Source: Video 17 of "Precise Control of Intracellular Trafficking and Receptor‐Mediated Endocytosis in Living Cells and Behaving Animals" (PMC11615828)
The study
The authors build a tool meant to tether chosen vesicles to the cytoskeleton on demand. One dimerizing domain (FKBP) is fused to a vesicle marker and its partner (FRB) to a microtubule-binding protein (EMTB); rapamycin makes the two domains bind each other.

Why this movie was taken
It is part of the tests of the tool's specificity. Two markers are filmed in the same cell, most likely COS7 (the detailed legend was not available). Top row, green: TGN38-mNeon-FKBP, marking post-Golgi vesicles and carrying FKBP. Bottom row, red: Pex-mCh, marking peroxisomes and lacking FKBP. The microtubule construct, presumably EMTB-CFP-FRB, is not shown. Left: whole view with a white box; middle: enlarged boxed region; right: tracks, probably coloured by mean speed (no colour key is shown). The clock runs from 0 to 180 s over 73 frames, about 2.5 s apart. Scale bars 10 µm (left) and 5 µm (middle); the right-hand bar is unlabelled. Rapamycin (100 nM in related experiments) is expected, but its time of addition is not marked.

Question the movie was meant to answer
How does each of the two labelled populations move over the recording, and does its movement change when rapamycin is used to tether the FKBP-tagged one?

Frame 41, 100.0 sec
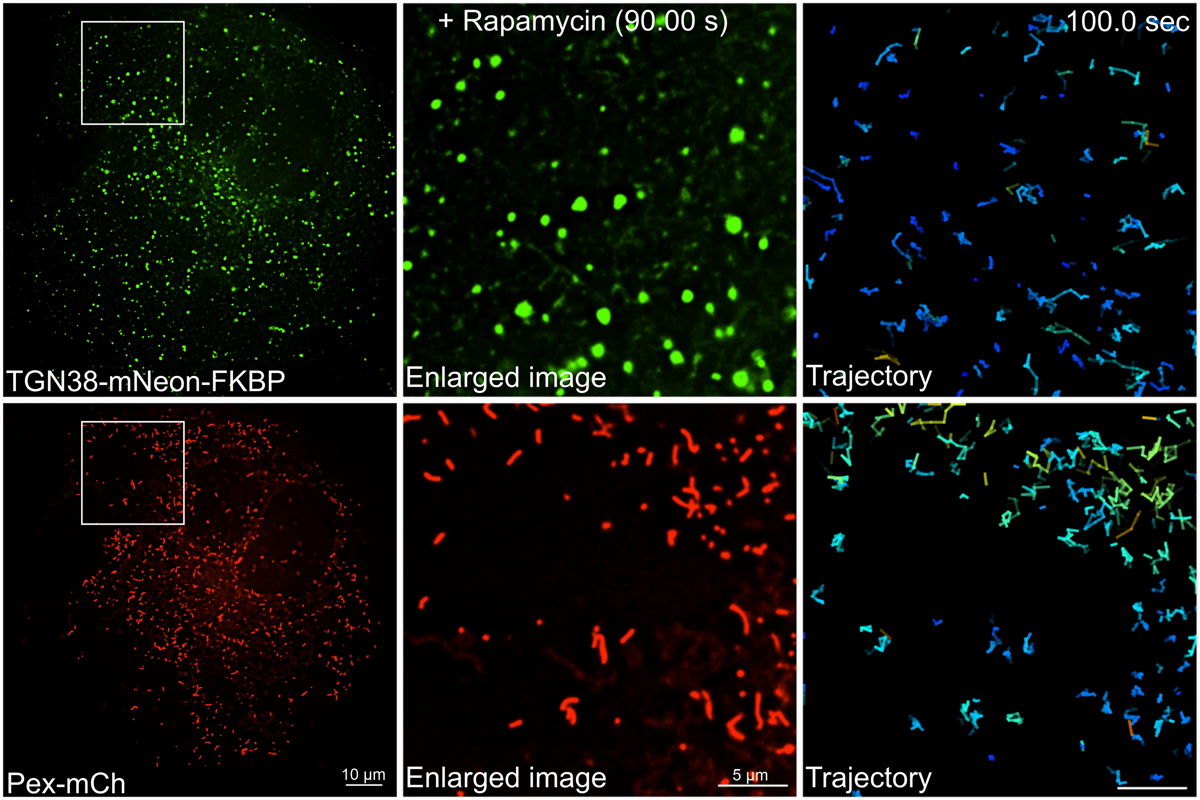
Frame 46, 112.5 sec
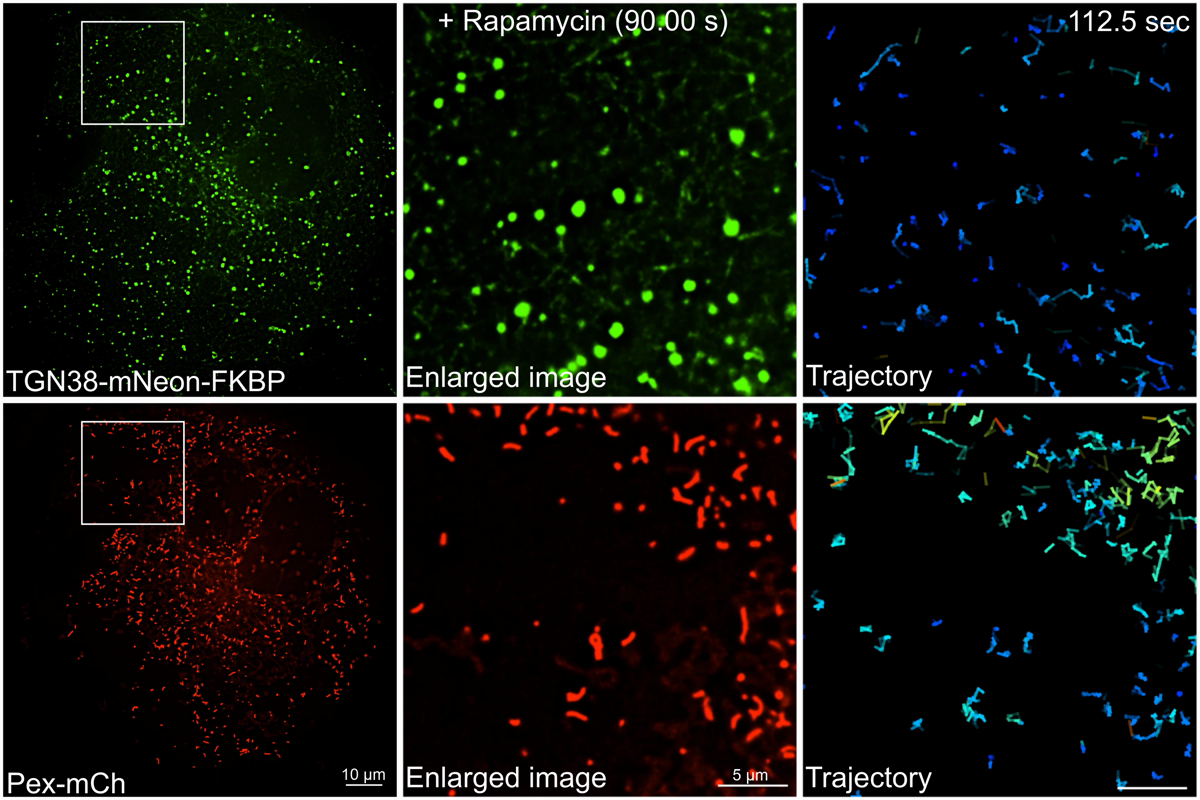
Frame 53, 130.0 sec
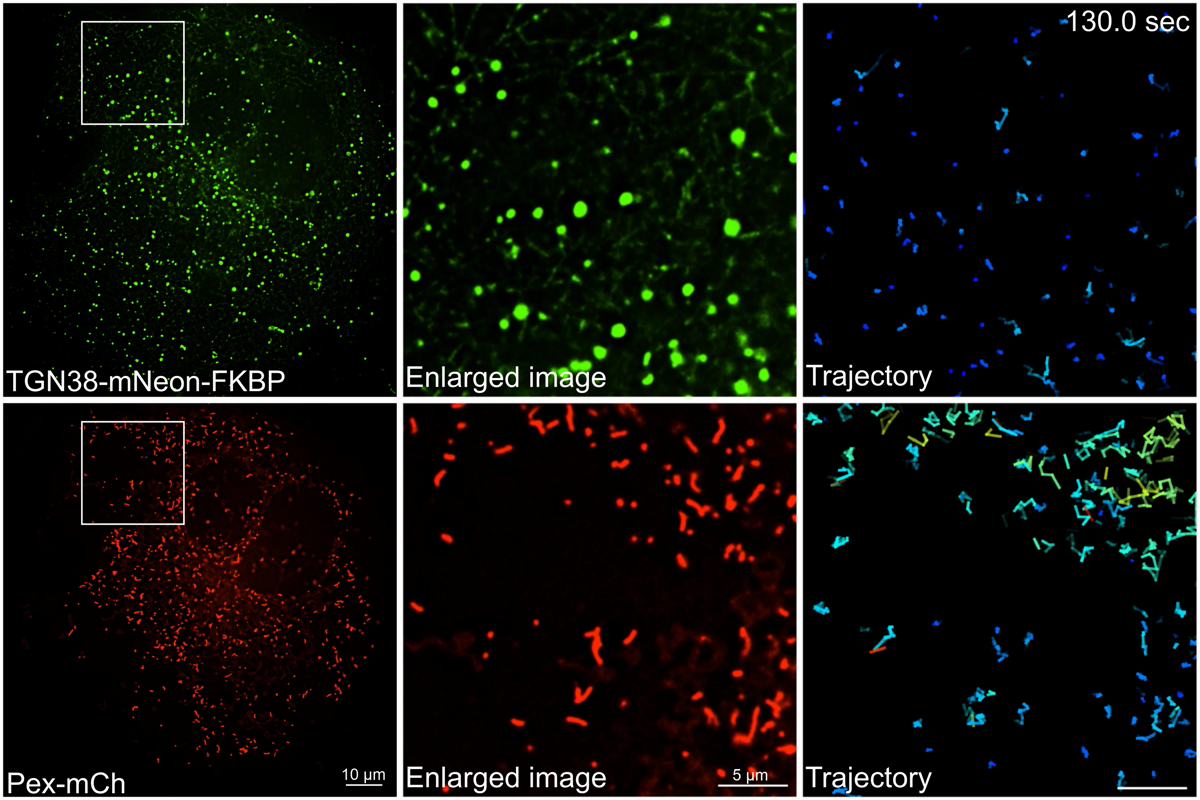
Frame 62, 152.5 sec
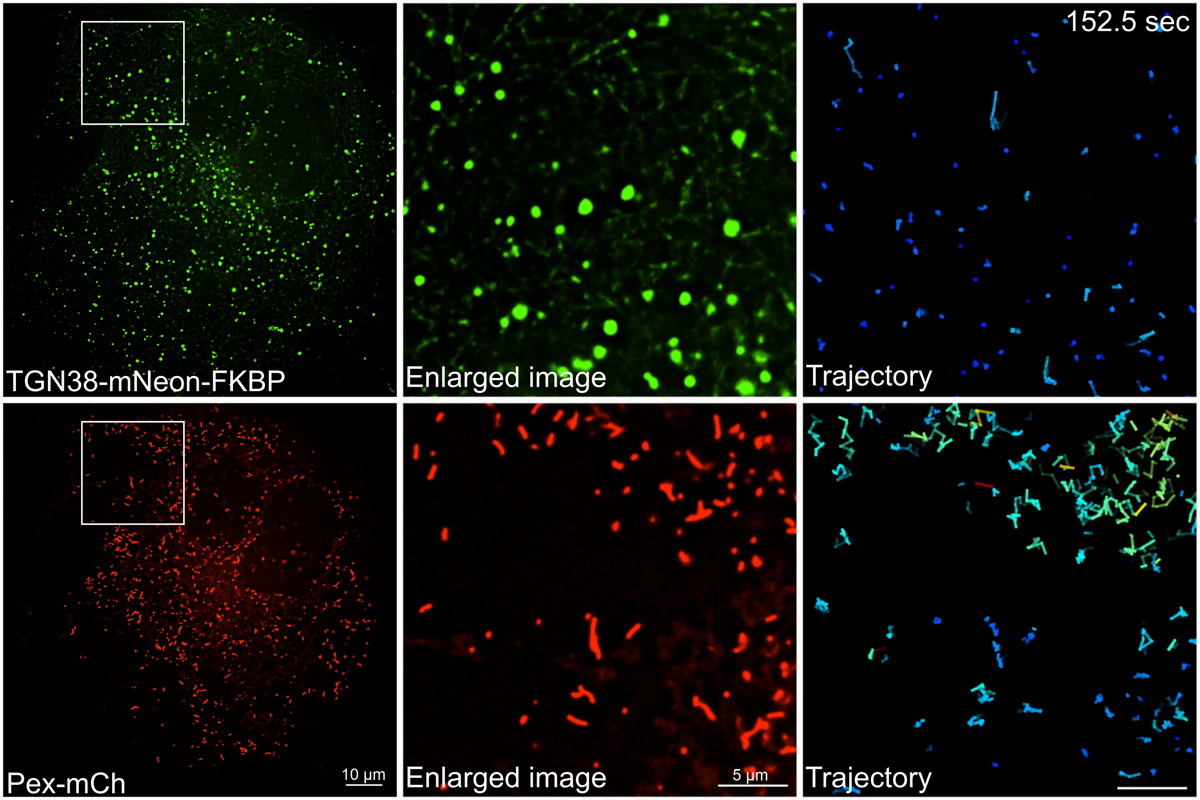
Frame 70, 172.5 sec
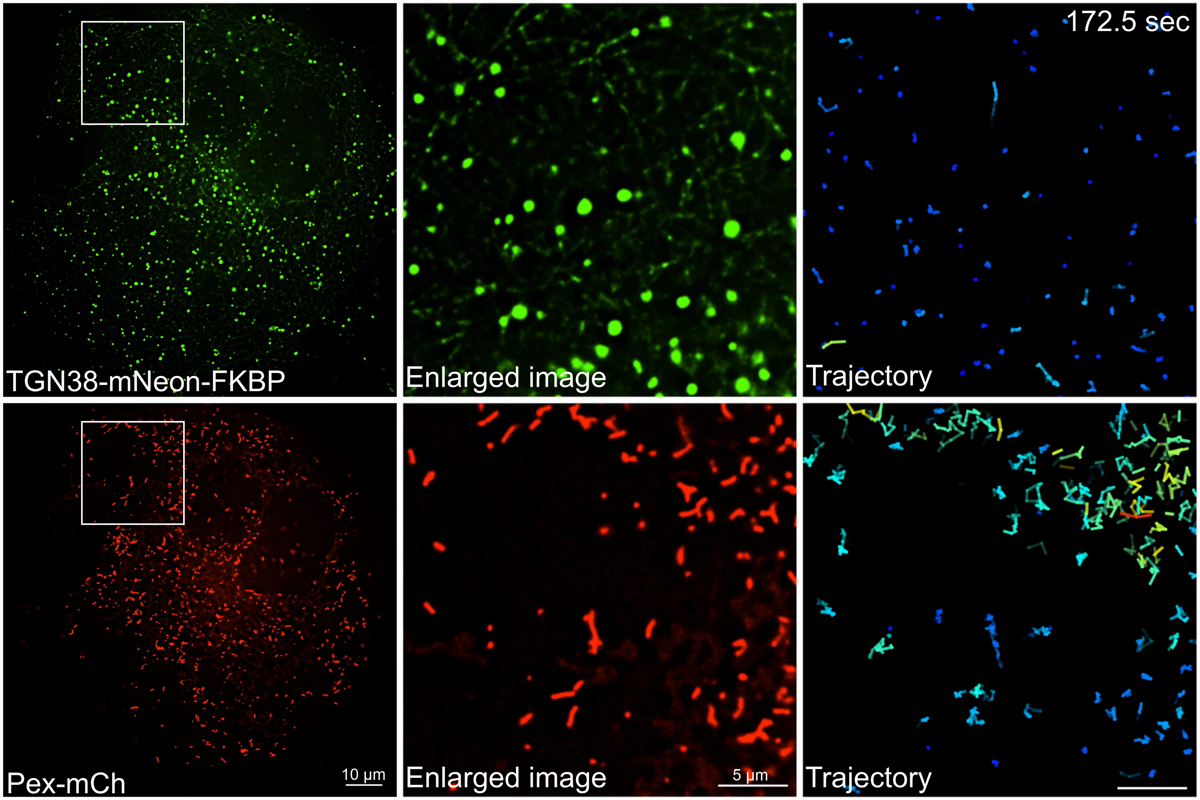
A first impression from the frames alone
Rapamycin reveals a stationary, thread-like TGN38 pool while the large vesicles stay bright. Seen: from about 95 s TGN38 signal gathers on fine threads that settle by about 107.5 s and persist to the end, while the large vesicles remain bright and in place. The threads therefore probably draw on a dispersed pool rather than on the visible vesicles. Known: TGN38 is a transmembrane protein that cycles through the plasma membrane and passes through the ER, and FKBP on its cytosolic tail can reach EMTB from any of these membranes. Inference: besides captured small carriers or tubules, plasma membrane or ER carrying TGN38-FKBP could be zippered onto nearby microtubules. That would be an unintended membrane-microtubule contact, and it would mean the tool acts on more than post-Golgi vesicles.

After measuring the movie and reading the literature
Tether drug gathers dim TGN38 onto stationary threads
Seconds after rapamycin, a dim, scattered signal of the trafficking protein TGN38 sharpens into stationary threads, probably along microtubules, while the large vesicles keep their measured brightness; which membrane or protein pool forms the threads was not tested.

What the threads are made of was not tested and cannot be from these files: no surface, ER or small-vesicle label was imaged. What is seen is the following.

In this COS7 cell TGN38-mNeon-FKBP sits in large bright vesicles and a dim, flickering haze, with an occasional faint line. Within about 5 s of the 90 s rapamycin label the haze sharpens into fine beaded threads. Ridge signal outside vesicles rises by a third (0.136 to 0.182, pre-drug SD 0.003), thread length about tenfold, and 10 s pattern correlation from 0.54 to about 0.87. The gain is largest near the periphery. Large-vesicle signal does not fall, although saturation would hide small losses. About two-thirds of the rise is complete by 107.5 s, so "settled" is too strong.

Threads appear in 3 of 4 TGN38 cells given a tether and drug (S17, S8, S4) and in 0 of 2 controls (DMSO; no FKBP). The gibberellin cell shows no clear threads, and the S4 gain is weak once corrected for background (x1.17). The TGN38 pattern comes to match microtubules in 1 of 2 cells tested: S8, 0.07 to 0.30 against a null of 0.07-0.08; in S4 it is not above chance. In the main cell microtubule identity is inferred, since Fig S14b shows EMTB but could not be registered.

The best reading (about 0.55, inferred) is capture of small mobile post-Golgi or recycling carriers and thin tubules. The nearest paper opened, PMC7039206, shows FKBP/rapamycin capture of flickering small vesicles on mitochondria. Against it, the whole-field rise here is faster (12 s against 38 s) and the apparent depletion of the haze was a selection effect. Soluble mNeon-FKBP from cleavage is a serious rival (about 0.22): the paper shows it painting microtubules rapidly (Fig S3). The reader's plasma membrane or ER zippering has no direct support: no ER-like network before the drug, and no threads in the one LAMP1 cell with a strong diffuse pool. It is not excluded.

The paper's design is trapping on microtubules, but Fig S14 plots only vesicle speed, and tracking used 0.8-1 µm blobs. I found no mention of thread-like TGN38. What is left as new is small: in these three cells the tool also gathers a dim TGN38 signal that the speed plots largely leave out. Surface-label uptake, an ER marker, FRAP of the haze and faster imaging with EMTB would settle its identity.

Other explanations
1. Cleaved or soluble mNeon-FKBP painting microtubules (about 0.22). For: the paper shows cytosolic mNeon-FKBP doing this (Fig S3), and the whole-field tau of 11-14 s is closer to its fast rise than to 38 s. Against: TGN38 is transmembrane (established); threads are sparse and beaded; the strongest keep brightening. A mixture is possible. Needed and not available: a blot or FRAP of the dispersed signal.
2. Plasma membrane or ER TGN38 zippered onto microtubules, the first reader's inference (about 0.12). For: TGN38 cycles through the surface (established). Against: no ER-like network in short pre-drug averages; LAMP1-FKBP with a strong diffuse, surface-like pool gives no threads in 1 of 1 cell (x1.00), though that box is central and thick. Needed and not available: surface and ER markers.
3. Large vesicles or tubules drawn out along microtubules (about 0.07). For: short tails in S8 and S4. Against: vesicle signal constant; saturation limits this.
4. CFP bleed-through, focus or display change (about 0.04). For: the 13% rise in total non-vesicle signal could include a focus change. The fitted onset in S4, 85.7±1.4 s, lies just before the 90 s label and in S8, 89.8±1.2 s, on it, so timing there is loose. Against: controls with EMTB-CFP-FRB gain no threads; peroxisome channel unchanged.

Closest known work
Nearest opened: PMC7039206 (passages). FKBP-TPD54 rerouted by rapamycin to FRB on mitochondria captures about 30 nm vesicles that had looked cytoplasmic and flickering; tau about 38 s. Same: FKBP/FRB capture turning flickering haze into a fixed outline. Different: mitochondria, TPD54, and STORM/EM evidence. What is left as new: only that TGN38-FKBP shows a comparable change onto thread-like, probably microtubule, anchors; its composition is unproven.
PMC10587482 (opened, passages): small vesicles move mostly by diffusion, 0.22 µm²/s by FRAP; no microtubule tether.
PMC11615828 (source, opened): cytosolic mNeon-FKBP on microtubules, Fig S3.
PMC12045599 and PMC2845799 (abstracts only): in-cell vesicle capture; rapamycin rerouting to mitochondria.
No paper was found showing TGN38, plasma membrane or ER zippered onto microtubules by FKBP/FRB; searches covered titles and abstracts only.

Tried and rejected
Off-thread depletion as proof of a dispersed source: rejected, since choosing pixels at the start or the end gives mirror-image trends. Per-pixel step-versus-gradual arrival: outcome-selected with wide spread (7.5 s jump 43-132% of the rise), not used. First thread mask (81 px) excluded too much area and the script crashed; redone in a check. A match of the outcome-selected tau (35 s) with published vesicle capture (38 s) was considered and not used as evidence, because the whole-field tau is 12.4 s. Microtubule match in S4 TGN38: no better than chance. S5 without FKBP already correlates with microtubules before the drug and stays so (0.22 to 0.25, null 95% 0.12-0.14), so only before/after changes count. The test does find visible cases in S4: Rab5b 0.12 to 0.38, Rab11a-labelled panel 0.08 to 0.52. LAMP1 goes from 0.18 to 0.22 (null 95% 0.18-0.19), no clear change. Kinetic fits of the S4 Rab panels hit bounds or were unstable. The ridge/background ratio of 1.17 for S4 TGN38 is no higher than for PCM1F2 (1.18) or VAMP2 (1.17), so that panel rests on raw ridge and on what is seen.

